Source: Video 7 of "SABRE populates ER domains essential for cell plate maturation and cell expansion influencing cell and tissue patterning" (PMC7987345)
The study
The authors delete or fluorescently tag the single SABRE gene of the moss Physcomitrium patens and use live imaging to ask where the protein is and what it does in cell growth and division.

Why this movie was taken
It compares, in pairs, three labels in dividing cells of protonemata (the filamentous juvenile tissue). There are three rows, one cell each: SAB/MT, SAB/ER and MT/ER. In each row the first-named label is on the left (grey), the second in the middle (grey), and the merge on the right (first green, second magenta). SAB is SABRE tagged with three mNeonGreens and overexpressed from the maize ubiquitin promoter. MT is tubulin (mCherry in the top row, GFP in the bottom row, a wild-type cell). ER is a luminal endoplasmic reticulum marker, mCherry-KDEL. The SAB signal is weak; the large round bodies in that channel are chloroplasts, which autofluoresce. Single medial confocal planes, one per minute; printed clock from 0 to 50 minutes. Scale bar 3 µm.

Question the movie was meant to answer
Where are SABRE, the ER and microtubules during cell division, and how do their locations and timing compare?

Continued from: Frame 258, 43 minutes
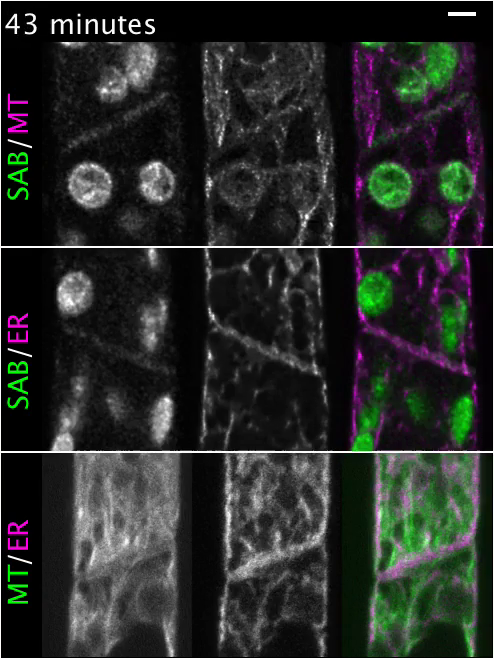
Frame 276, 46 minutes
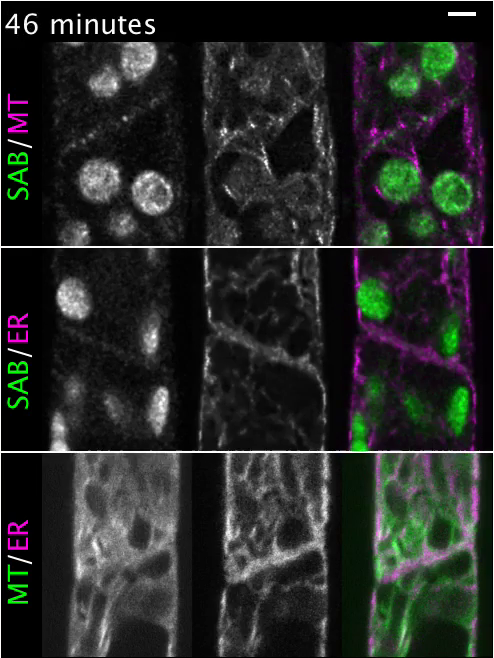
Interphase microtubules now reach the plate itself in the top cell, while chloroplasts and vacuoles crowd around it. The faint tubulin along the plane strengthens from 44 minutes, and thin fibres and bright short pieces gather along much of it by 46; one bundle runs from near the plate between a chloroplast and a dark, probably vacuolar space that widened by 45. These microtubules probably belong to the cortical array on the new wall's faces, since no phragmoplast-like bundles return. SABRE had lined the plane throughout the minutes when tubulin did not, so the present overlap need not mean binding.

SABRE is weaker at 44 minutes than at 43, then recovers slightly; by 46 it spans most of the plane unevenly, with a few bright spots. In the middle cell it remains a weak but continuous line with little change, although the ER line broadens and small loops open near one end.

In the bottom cell, rounded spaces lacking tubulin and rimmed by ER, either chloroplasts or small vacuoles, press against both sides of the plate. Axial bundles sharpen again in one daughter, yet the plane's ER stays continuous.

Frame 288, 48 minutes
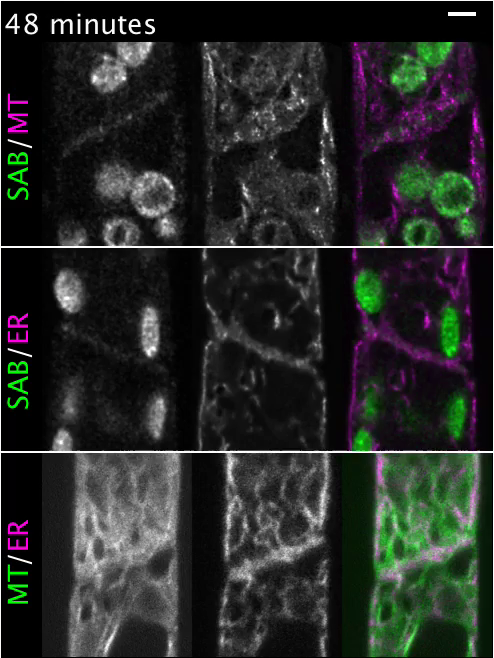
Interphase microtubules build up at the top cell's new wall, but SABRE does not spread with them. At 47 minutes dense, bright tubulin lines most of the plane and meets a long bundle along one side wall; by 48 it has broadened into a speckled band, mostly toward one daughter. Many specks may be cortical microtubules cut end-on, or a thicker cytoplasmic layer may have moved in between the vacuoles. SABRE stays a narrow line within this band, at the strength it had at 46 minutes, so the two overlap without sharing a distribution.

In the middle cell, the plane's ER narrows again and SABRE continues as a weak line along it, while the cytoplasmic mesh thins to isolated strands and small loops, leaving large ER-poor spaces.

In the bottom cell, a dark space beside the plate gives way to ER mesh by 47 minutes. Across the plate, a rounded zone of even, intermediate tubulin signal is partly outlined by ER. It is only 4–5 µm across, about the size of the chloroplasts in the other rows, and it lacks the complete, bright ER rim of the daughter nuclei seen earlier, so it is more likely a chloroplast than a nucleus. One bundle still edges the neighbouring probable vacuole.

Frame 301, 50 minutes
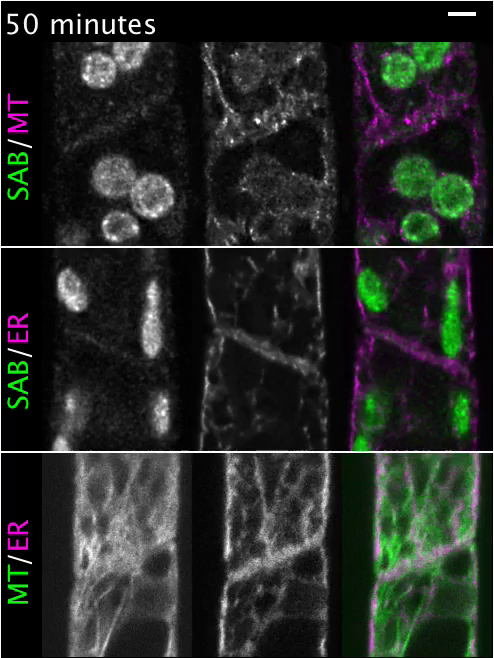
The two daughters of each cell now have turning-over interphase microtubules, while the mature plane keeps its ER and a weak line of SABRE. In the top cell, the long bundle beside one side wall shortens by 49 minutes and is mostly lost from this plane by 50. Tubulin at the plate changes from an even speckle to a few bright spots, and a curved strand now meets it from the opposite wall. SABRE stays a narrow line of almost unchanged strength that does not follow these spots, supporting its separate distribution.

In the middle cell, ER narrows into a straight, sharp band, with SABRE weak but continuous along it. In the bottom cell, long fibres converge near the plate by 50 minutes and an ER strand runs beside one, another local alignment. The even-tubulin zone becomes box-like between vacuoles, still without a nuclear ER rim.

Overall, SABRE gathers at the ER-rich plane within about 2 minutes of the first detectable ER, builds up with it to about 20 minutes, declines with it afterward and outlasts the phragmoplast. Whether it sits on ER or plate membrane remains unresolved.

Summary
These moss cells build a new wall between daughters by turning a centrosome-free spindle into a phragmoplast, the microtubule array that normally guides vesicles to the cell plate. The movie opens around late anaphase or telophase: ER already crosses the bottom cell's midzone, and from 1 minute a pair of ER-rimmed daughter nuclei reforms beyond the ends of the middle cell's division zone, growing to over 6 µm. The arrays shorten from about 10 to 8–9 µm by 6 minutes and broaden, while ER lines the plane from about 2 minutes in the middle cell. SABRE is detectable there from 4 minutes in both the top and middle cells.

Interior microtubules thin from about 6–8 minutes, nearly halve between 11 and 13, and are mostly gone by 15–16. The remaining pairs beside the walls are probably a ring in cross-section; they loosen at 25–29 and are gone by 32 as interphase fibres take over. SABRE and ER strengthen to about 20 minutes, then decline, but both persist to 50.

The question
Largely answered for location. Microtubules come first and leave first; ER and SABRE occupy the midplane while the array is dense and stay after it clears. In the middle cell, the only same-cell comparison, ER is detectable about 2 minutes before SABRE. Scaled to their own maxima, however, the two rise almost together, peak at 19–21 minutes, and fall to about 40% by 45–50, so a true ER lead is not established. The top cell at 13 minutes is the clearest view: SABRE crosses the thinned interior without following the clusters at the walls.

SABRE is weak and overexpressed, with one cell per pair. The movie cannot separate SABRE on ER from SABRE on the plate.

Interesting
First, SABRE and ER rise and fall together at the middle cell's plane. ER elsewhere in that cell loses only about a quarter to a third by 50 minutes, so bleaching alone is unlikely to explain the plane ER's larger fall. I am confident of the shared course, but not of its cause. SABRE and ER could be followed in many cells with a plate-membrane marker, and after brief microtubule depolymerization.

Second, the middle cell's nuclei stay close while the other cells' phragmoplasts are dense, then each retreats about 4–5 µm between 8 and 20 minutes, as the interiors clear. Clearing might release them, but this compares different cells. Nuclei, tubulin and ER could be imaged in one cell, with and without microtubule stabilization.

Third, the tilt of the top and middle planes hardly changes from about 5 to 50 minutes, while the bottom cell's early ER strand tilts further in its first 5. Orientation is therefore probably set as the phragmoplast forms. In moss gametophore cells spindle movement can shift the division plane (PMC9072379); tracking spindle and wall angles in many protonemal cells would test this. SABRE's changing beads are not clearly more than noise, so I draw no conclusion from them.

